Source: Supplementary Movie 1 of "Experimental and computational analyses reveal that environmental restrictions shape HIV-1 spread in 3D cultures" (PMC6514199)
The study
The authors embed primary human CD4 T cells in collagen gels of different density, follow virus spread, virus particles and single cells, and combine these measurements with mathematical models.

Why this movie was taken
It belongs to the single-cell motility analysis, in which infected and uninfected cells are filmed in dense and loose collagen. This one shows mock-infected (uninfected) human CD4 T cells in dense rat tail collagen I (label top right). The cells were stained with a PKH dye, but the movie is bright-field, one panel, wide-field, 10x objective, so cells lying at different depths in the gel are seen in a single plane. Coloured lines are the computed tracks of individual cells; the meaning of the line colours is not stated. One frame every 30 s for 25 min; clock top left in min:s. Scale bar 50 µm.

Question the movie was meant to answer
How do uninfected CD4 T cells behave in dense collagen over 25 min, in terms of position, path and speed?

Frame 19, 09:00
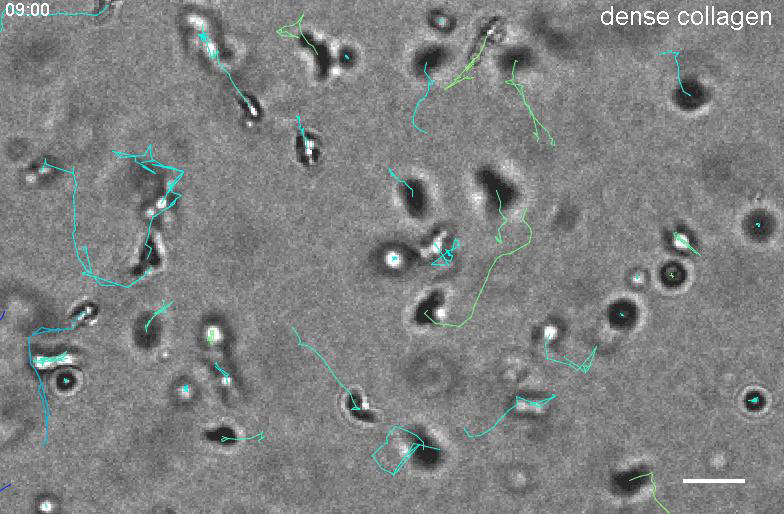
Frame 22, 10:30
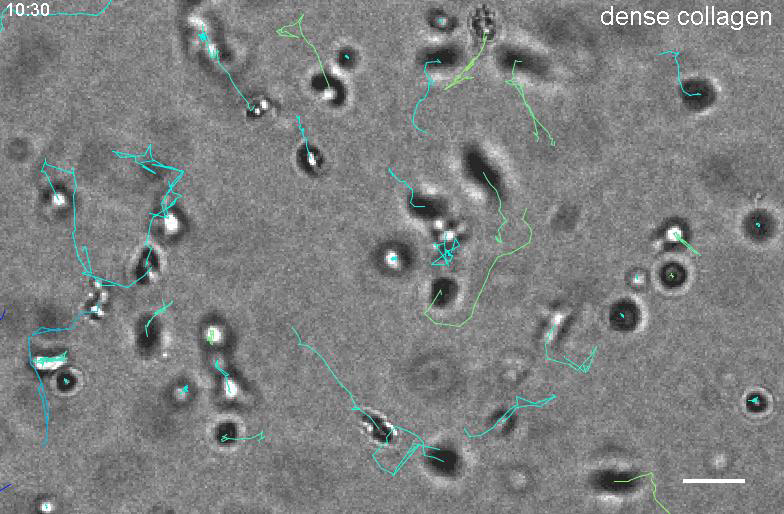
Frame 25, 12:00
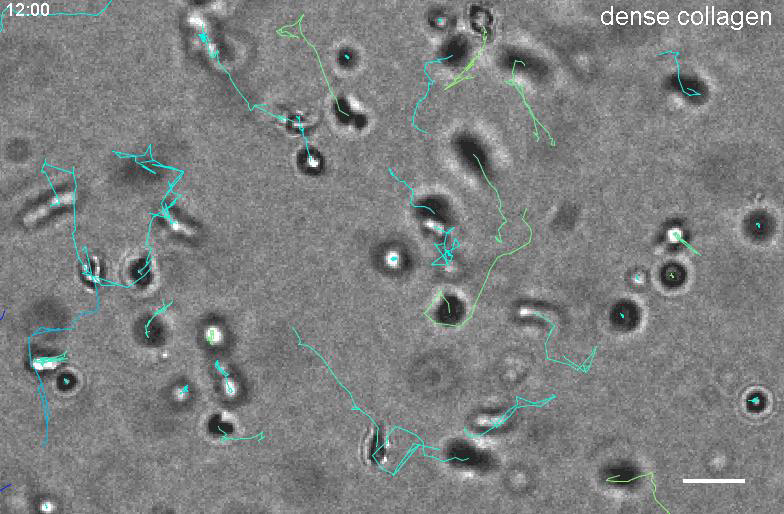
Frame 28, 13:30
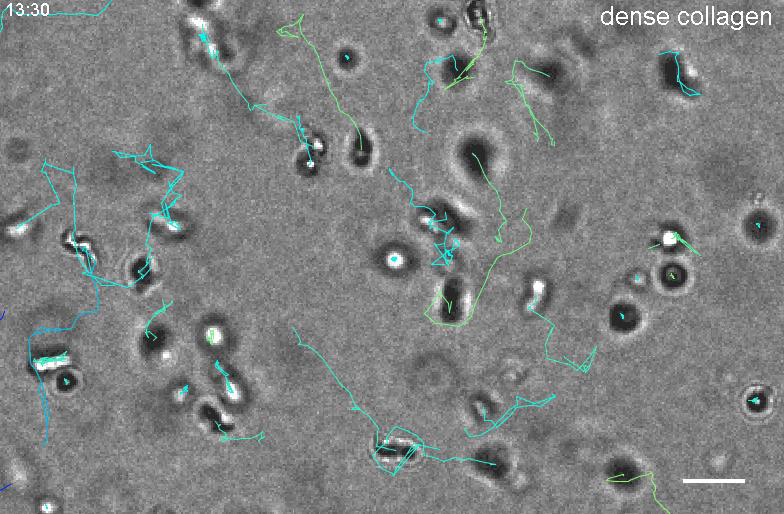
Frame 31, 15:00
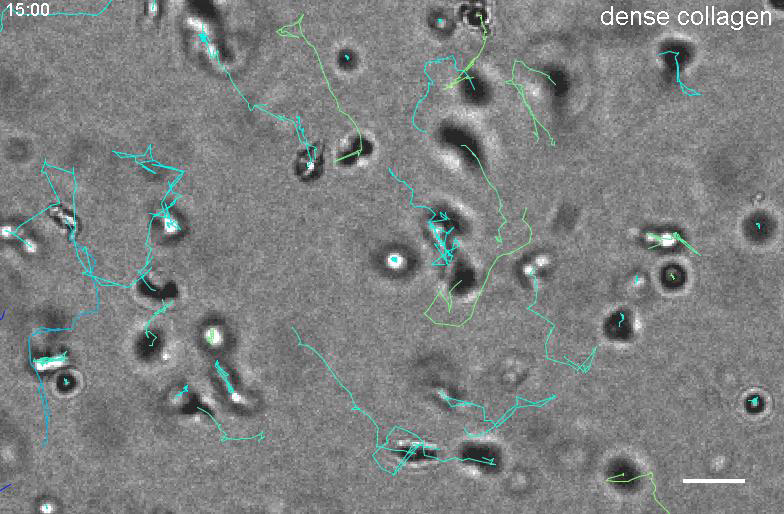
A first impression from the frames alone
Return along its own track is several times faster than the outbound trip. Seen: the cell creeps up and left along this segment from about 09:00 to about 15:30-16:00. It then sits merged in projection with another dark cell and clearly separates again by 23:30. Between 24:00 and 25:00 it comes back about 50-55 µm, almost on top of its old line, to roughly where it was at 09:00. The same path therefore took about 6-7 min outbound and about 1 min back. My notes recorded the retrace but not this asymmetry, and about 50 µm/min is well above the other runs here. Inference: the first passage may have widened or aligned a channel, so the nucleus met less resistance on the return. Alternatives are stored tension released on detachment from the neighbour, a spontaneous change to a fast state, or an identity error.

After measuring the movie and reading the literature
Fast return run, but possibly another cell
In one event, a dark T cell image sped about 54 µm in one minute back along a line that had taken about 6.6 minutes to cover the other way, but two cell images had merged in between and the runner has the size of the neighbour, so it may not be the same cell.

What the claim needs most, depth, a label on each cell and collagen images before and after, is absent from this bright-field movie, so who returned and why cannot be settled.

What is seen is one event. Between 24:00 and 25:00 a dark body moves 25.9 and then 28.5 µm, 54 µm net, within 2 µm of a centroid line drawn 6 to 16 minutes earlier. The same stretch had taken about 6.6 minutes. The field was stable and general movement normal. In 56 dark-body tracks in dense collagen no 60 s displacement reached 45 µm; loose collagen has several. The outbound trip was uneven, about 12 µm/min for 3.5 minutes and then dithering, so the sixfold figure mixes speed with pausing.

The weak link is identity. In frames 35-47 the traveller and a neighbour form one blob. Before, in 10 of 10 frames, the lower body is the larger (1058-1267 against 688-828 px). After, in 4 of 4 frames, the lower body, the runner, is the smaller (665-784 against 1033-1106 px). The reversal holds at three thresholds and in the dark core. Two-ellipse fits put the larger body below early in the merge and above, or undecided, later. The cells may therefore have changed places.

A stricter control weakens this. Comparable size changes are rare per comparison (10 and 9 of 354) but occur in 6 and 3 of 21 dense tracks, and more often without the gate on size jumps, linking errors included. One cell at the right grows from about 700 to over 1000 px while it looks like one body. Size follows depth as well as identity. I lower the swap to about 0.5, still the largest single share. The authors' overlay keeps one track, but their Methods split merged detections statistically, correct by hand and work in a 2D projection.

If it is the same cell, a spontaneous switch from arrest to fast motion suffices; mock cells spend about a third of the time arrested. A widened channel is untested. Among other tracked retraces the way back was faster in 2 of 4 in dense and 1 of 1 in loose collagen, no better than chance. Recoil fits poorly, because the long steps follow separation and do not decay.

I found no return speeds in the paper's text, Figs 4-6 or supplementary text; its peer review file could not be read. The nearest paper opened, PMC8416057, links T cell speed in dense collagen to nuclear deformability, not to re-use of a path.

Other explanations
(1) Same cell, spontaneous switch from slow or arrested to fast, with a depth change: about 0.32. For: overlay continuity; stop-and-go is normal, with 34.9% arrest for mock cells in dense collagen; size varies in other cells. Against: needs opposite size changes in both cells. (2) Same cell, return eased by a channel opened on the first pass: about 0.08. For: overlap within 2 µm; back faster in 3 of 5 other tracked retraces (2 of 4 dense, 1 of 1 loose). Against: 2 of 4 dense retraces were slower on the way back (1.0 out, 2.5 back; 1.5 out, 2.5 back); 3 of 5 is what chance gives; no collagen imaging in this movie; outbound time includes dithering. (3) Stored tension released on detachment: about 0.03. Against: already separate at f48, it moves only 6.8 µm to f49, and then two long steps follow that do not decay. (4) A third body or a splice: about 0.07. Against: smooth orientation and stable area f48-51, normal field activity.

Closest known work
Nearest opened: PMC8416057 (passages): primary human CTLs in 2-5 mg/ml collagen; velocity and persistence fall with density, and velocity correlates with nuclear deformability. Same: T cells slowed by dense collagen, nucleus as limit. Differs: no re-use of one path in the passages read. PMC6514199 (opened): same experiment; speeds, arrests, turning; no retrace asymmetry. PMC12994749 (opened, passages): modelled mean speeds about 10-12 µm/min for bleb-based T cell motion; no retracing. Abstract only: PMC5647329 (lung T cells switch between confined and nearly straight motion; closest to rival 1), PMC5747518 (human T cells pause in confined spaces), PMC10729874 (confinement primes cancer cells for speed), PMC6175826 (matrix plasticity and cancer cell migration). What would be left as new: a faster second passage by a T cell along a path already used in collagen; this one event does not establish it.

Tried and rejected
Drift and uneven timing: rejected. Two-ellipse fits of fixed size class: indicative, with ties. Halo brightness as identity mark: overlaps. Speeds from overlay segments: coarse, hint only. First area control: too favourable, replaced by a check, which weakens the swap. Retrace survey: 5 usable cases, too few. Second detector in a check (7.0/4.0, 2.5/1.5, 2.0/1.5 min out/back, all back faster in 3 of 3) partly repeats the same cells and is segmented loosely; not counted. Two false ~58 µm steps in a check discarded. Peer review page not viewable.

